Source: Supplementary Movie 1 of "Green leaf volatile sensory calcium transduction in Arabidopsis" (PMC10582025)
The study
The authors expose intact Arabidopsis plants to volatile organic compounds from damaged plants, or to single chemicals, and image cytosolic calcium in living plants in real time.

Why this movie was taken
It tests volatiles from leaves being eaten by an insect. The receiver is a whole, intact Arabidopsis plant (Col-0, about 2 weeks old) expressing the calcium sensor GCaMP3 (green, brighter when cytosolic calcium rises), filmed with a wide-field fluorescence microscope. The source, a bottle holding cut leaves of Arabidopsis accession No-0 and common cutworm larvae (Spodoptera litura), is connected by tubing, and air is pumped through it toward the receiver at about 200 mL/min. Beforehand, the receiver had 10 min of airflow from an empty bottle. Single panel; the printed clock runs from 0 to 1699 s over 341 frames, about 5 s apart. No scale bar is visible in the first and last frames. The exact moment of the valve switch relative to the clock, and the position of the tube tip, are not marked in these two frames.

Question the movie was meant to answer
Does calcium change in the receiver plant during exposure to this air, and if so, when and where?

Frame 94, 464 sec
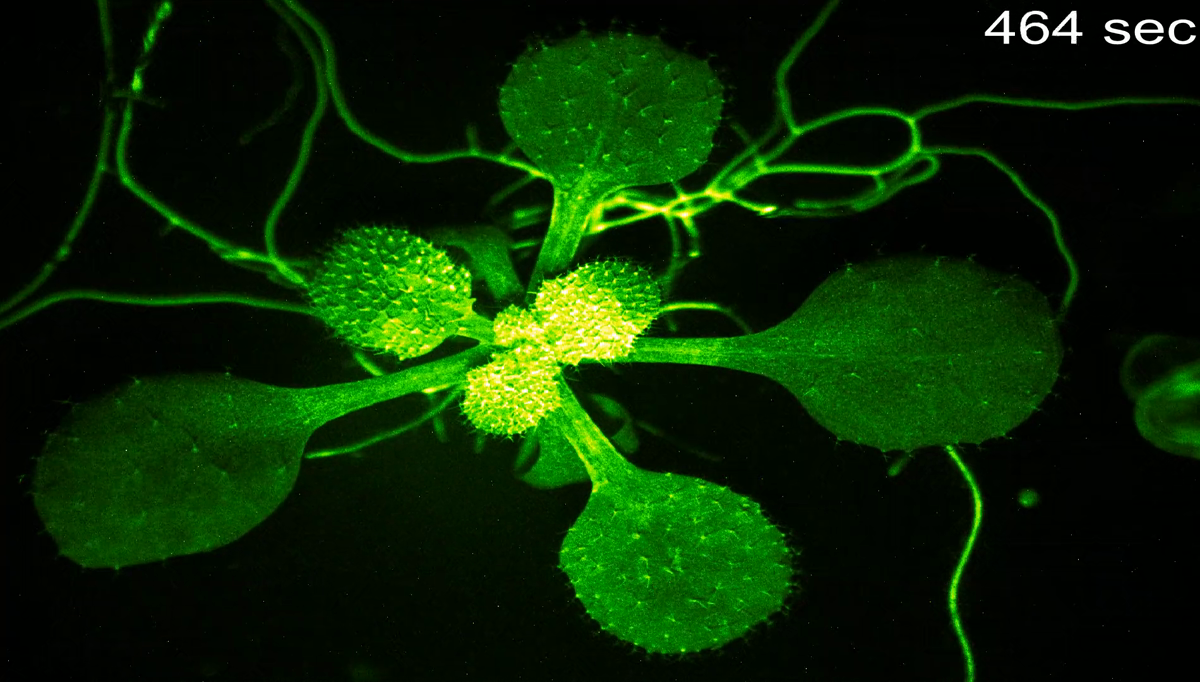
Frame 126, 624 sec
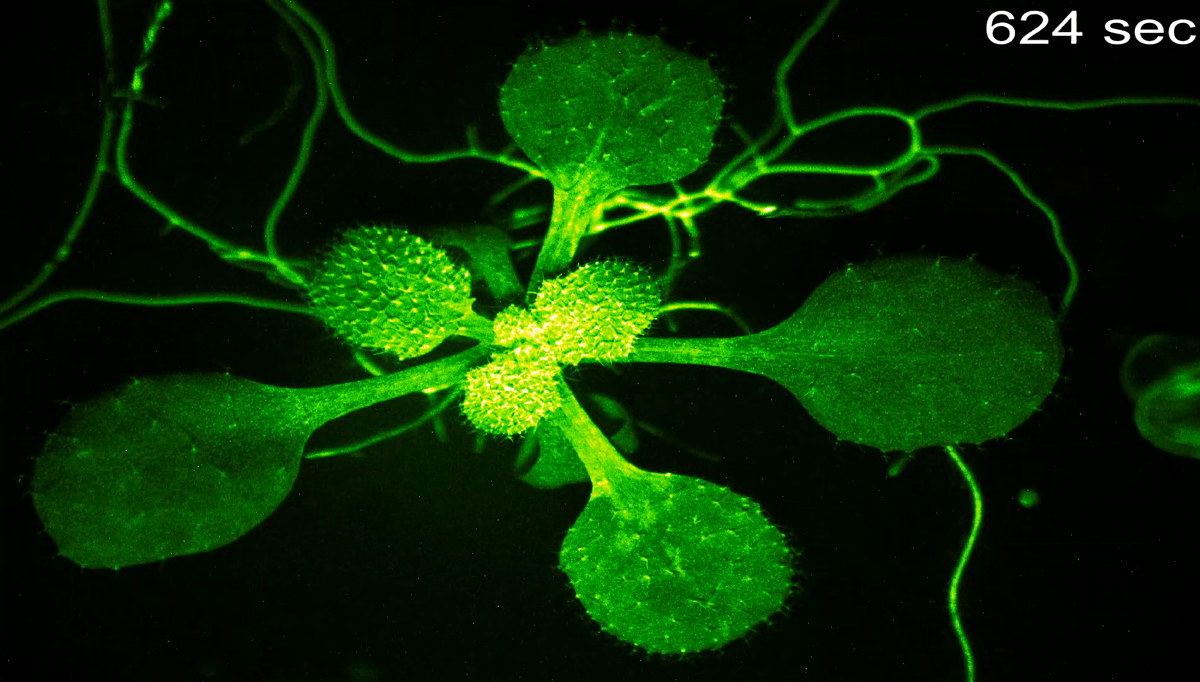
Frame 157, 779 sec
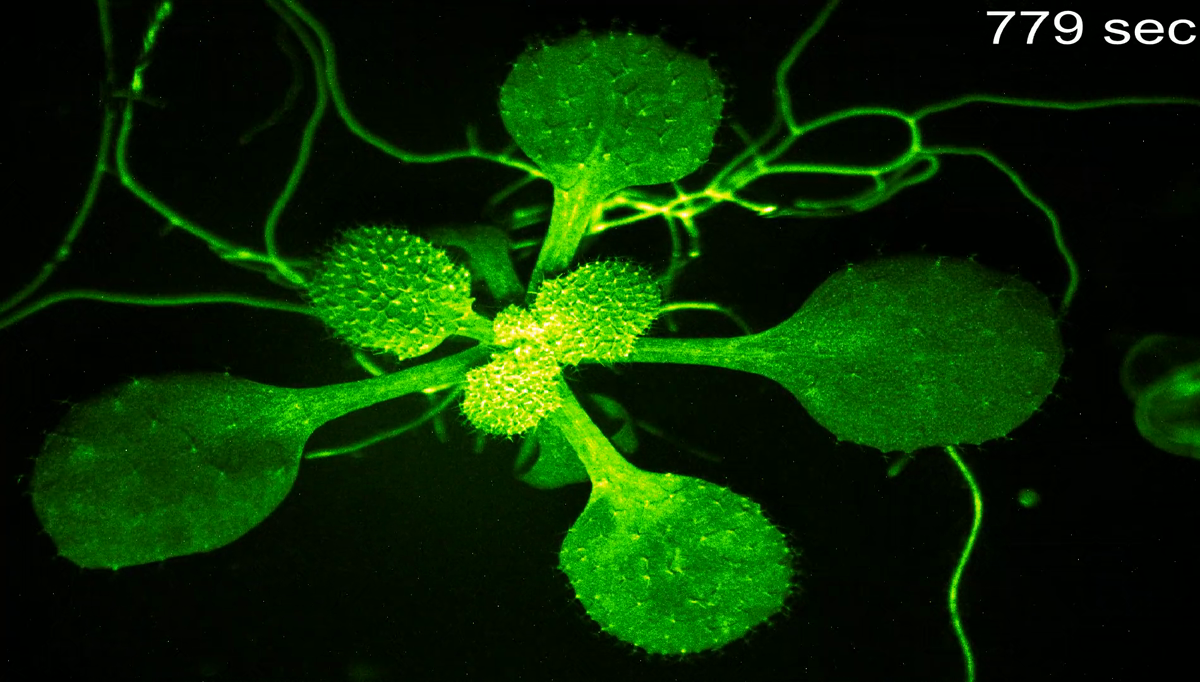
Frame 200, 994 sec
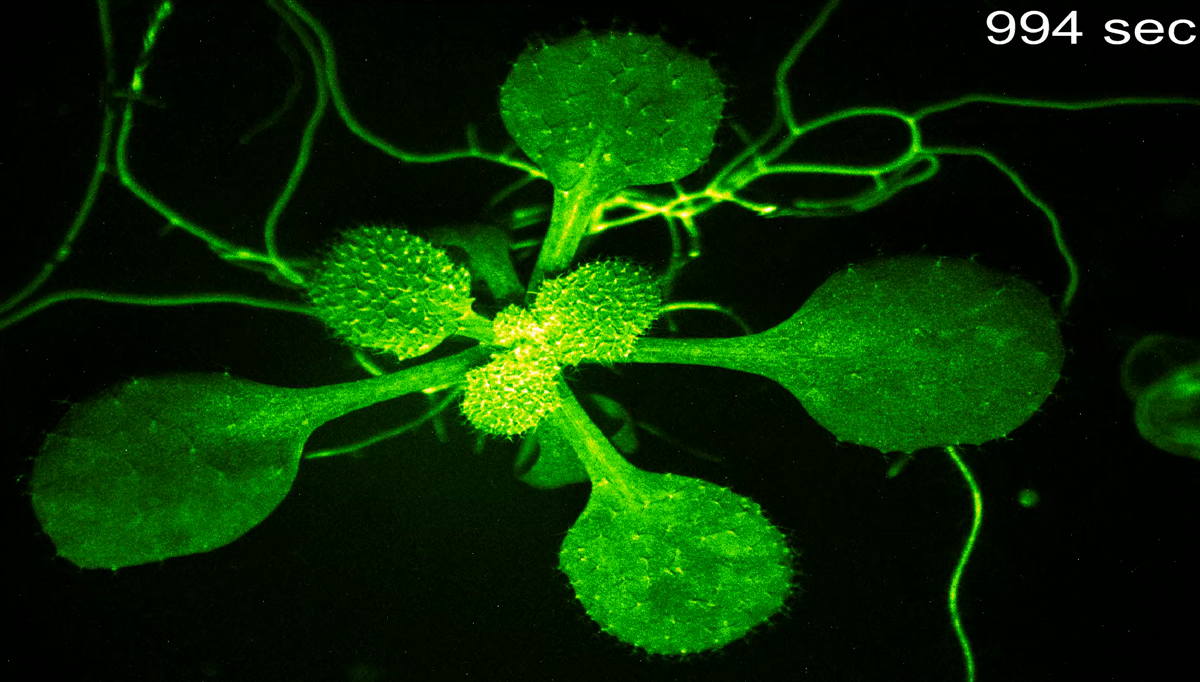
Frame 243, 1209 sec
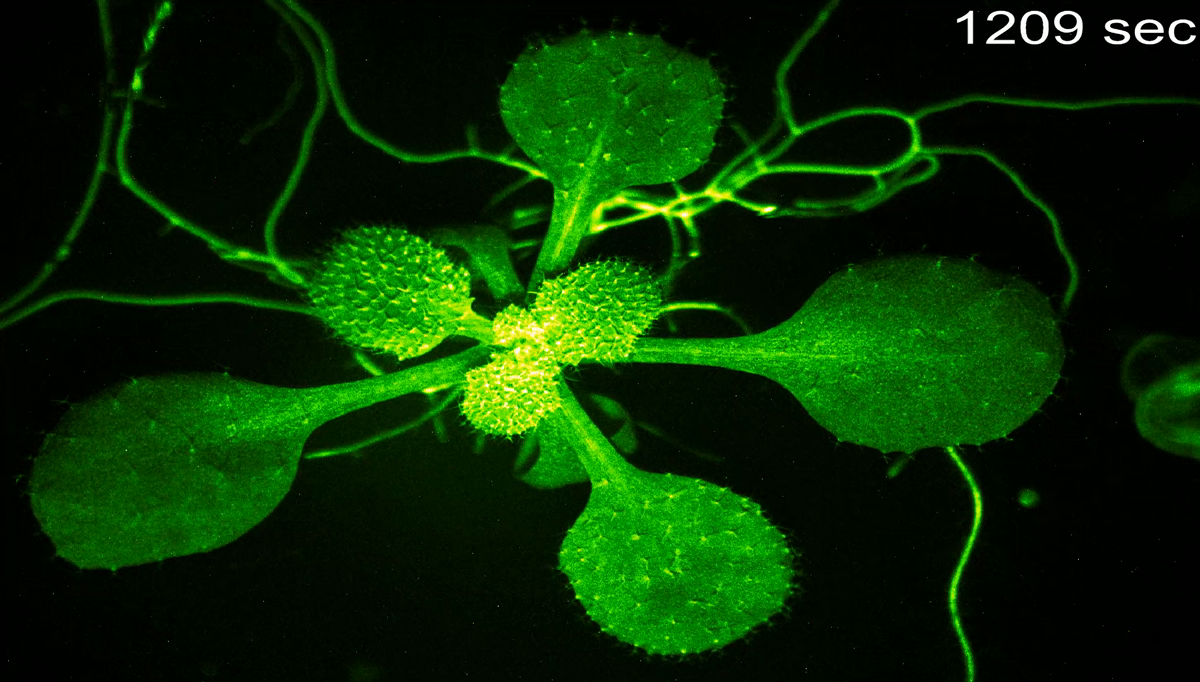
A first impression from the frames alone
The calcium surge and its recovery both run base to tip, like a very slow pulse through the leaf. Seen: GCaMP3 rises first in the petiole (by about 464 s), then at the blade junction (519-544 s), then as a widening zone in the blade base (679-779 s) and a mottle further out (869-1014 s). The fall follows the same order: petiole and junction are fading by 994 s while the blade stays bright, and the blade fades by 1209 s. Each region therefore has a transient lasting minutes, offset along the leaf axis. Known: wound and glutamate calcium waves cross comparable distances in seconds to a couple of minutes and follow veins. Inference: this is either a slow relay between cells or a phase gradient, with each cell running its own clock set by maturity or volatile uptake and no signal passing. Mid-blade patches before the base fills favour a phase gradient or local thresholds, but do not exclude a relay.

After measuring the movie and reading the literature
Slow base-first calcium surge fades near blade base
In six of six leaves measured on two plants given air from caterpillar-fed leaves, calcium tended to peak earlier in the leaf stalk than in the blade base, minutes apart, but outer blades showed no consistent order, and whether the volatiles, the microscope light or the airflow change caused it is untested.

No movie here tests the cause: there is no empty-bottle control with the same light onset and flow step, and no junction block. What follows is a description of two plants.

The reader saw a calcium pulse running from base to tip of one leaf, rising and falling in the same order. The basal part holds. In the south leaf the petiole peaks at about 700 s and the blade base at 829-1094 s; half-fall moves from 999 s to about 1174-1284 s. Drift is at most 0.4 px and the root is flat. The rest does not hold. In the outer two thirds peak time does not follow distance (rho -0.03), half-rise is not base-first because a shared rise lifts the outer blade early, and the outer blade keeps 67-79% of its rise.

Peak time increases with distance in the petiole and basal third of 6 of 6 leaves: four in Movie 1, two in Movie 2, the tomato airflow experiment (rho 0.24 to 0.80). The outer blades disagree in sign (-0.48 to +0.32). The fit is imperfect: part of the north petiole in Movie 1 peaks after its blade base, and its recovery order is mostly reversed. The order does not follow the tube, which lies beside the tip of leaf 1. With homogenate or hexenal the blade responds first by eye, and the paper reports tip-to-base progress for hexenals.

I lean to a positional phase gradient, at about 45%. Leaf age alone does not explain it: younger blades are earlier in Movie 1 but not in Movie 2. A continuous advance in two leaves also fits a short-range relay. Movie 7's lack of spread concerns another stimulus.

The trigger is open. Both airflow movies begin with an abrupt dimming of leaf regions, about 8-29%, followed by a climb; the three other movies measured do not. Imaging began at the valve switch as flow dropped from about 450 to 200 mL/min. Blue light can raise cytosolic calcium, though its reported maximum at about 3 min is earlier than these peaks.

The paper says the signal reached all parts within 20 min and plots leaf 1 only. Slow leaf calcium progress is known after touch, in the opposite direction. What remains is an unreported petiole-before-blade-base trend in two airflow movies, of unknown cause. The decisive test is empty-bottle air with identical light and flow steps.

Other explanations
1. Short-range relay or slow diffusion from petiole into blade base (about 30%). For: continuous advance in Movie 1 S and Movie 2 N (2 of 6 leaves); speed of a few um/s compatible with small-molecule diffusion (inference). Against: no consistent order beyond the basal third; patches ahead; Movie 1 N out of order. Movie 7 and Fig. 5d-f show no spread from one Z-3-HAL-exposed leaf to the rosette, but that is another stimulus, direction and distance.

2. Trigger is light onset or the flow change, not volatiles (about 40% for a substantial part; concerns the trigger, so overlaps with the others). For: leaf regions dim by about 8-29% in the first frame interval and then climb in both airflow movies, and not in the 3 others measured (Movies 3, 4, 7); imaging started at the valve switch, with flow falling from about 450 to 200 mL/min; blue light raises cytosolic calcium through phototropins (PMC4915525). Against: the reported maximum influx is at about 3 min, earlier than 700-1100 s peaks. Movie 7's flat rosette has no start-up dip, so it does not test light onset. The Movie 2 root ROI dips about 6-8% and later rises to 1.54x, so it is not a clean reference.

3. Volatile supply gradient from the tube (about 5%). Against: leaf 1 peaks at its base first, tip last. Airflow over the dish was not mapped.

4. Movement, focus, bleaching or saturation (about 5%). Against: low drift in S and flat root in Movie 1. Drift of the other leaves was not measured, and the west leaf visibly moves.

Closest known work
Nearest: PMC10582025 (source, opened). Same movie; says the signal reaches all parts within 20 min and reports tip-to-base progress for hexenals. Left as new: the petiole-before-blade-base trend in 6 of 6 leaves of 2 airflow movies and its loss in the outer blade; the cause is not new knowledge, as it is untested.

PMC10511701 (opened at passages): touching a leaf tip gives a GCaMP3 rise from about 4-7 min, peaking at about 13 min, moving from tip to petiole. Same time scale, opposite direction, local mechanical stimulus. Slow leaf calcium progress is therefore already known.

PMC4915525 (opened at passages): reviews phototropin-dependent calcium rises under blue light; no rosette map.

PMC7028143 (abstract only): dark-induced calcium rises.

Seven searches (37 and none further; six in all) found no paper with a base-first order under airborne volatiles; the search covers titles and abstracts only.

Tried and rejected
Half-rise as order statistic: the shared rise makes the outer blade reach half early. Single-line kymograph: crosses a late midrib groove and trichomes; replaced by medians across the leaf. First leaf axes: missed the N and W petioles and misplaced the S junction; there the S blade-only rho was -0.22 and W -0.35, also against a base-to-tip trend in the blade; redone with masks shown. Leaf age as the sole ordering variable: holds in Movie 1, fails in Movie 2. First script failed on an import. Start-up dip was not measured in Movie 5. Junction block and clean-air control: cannot be done on the files listed.

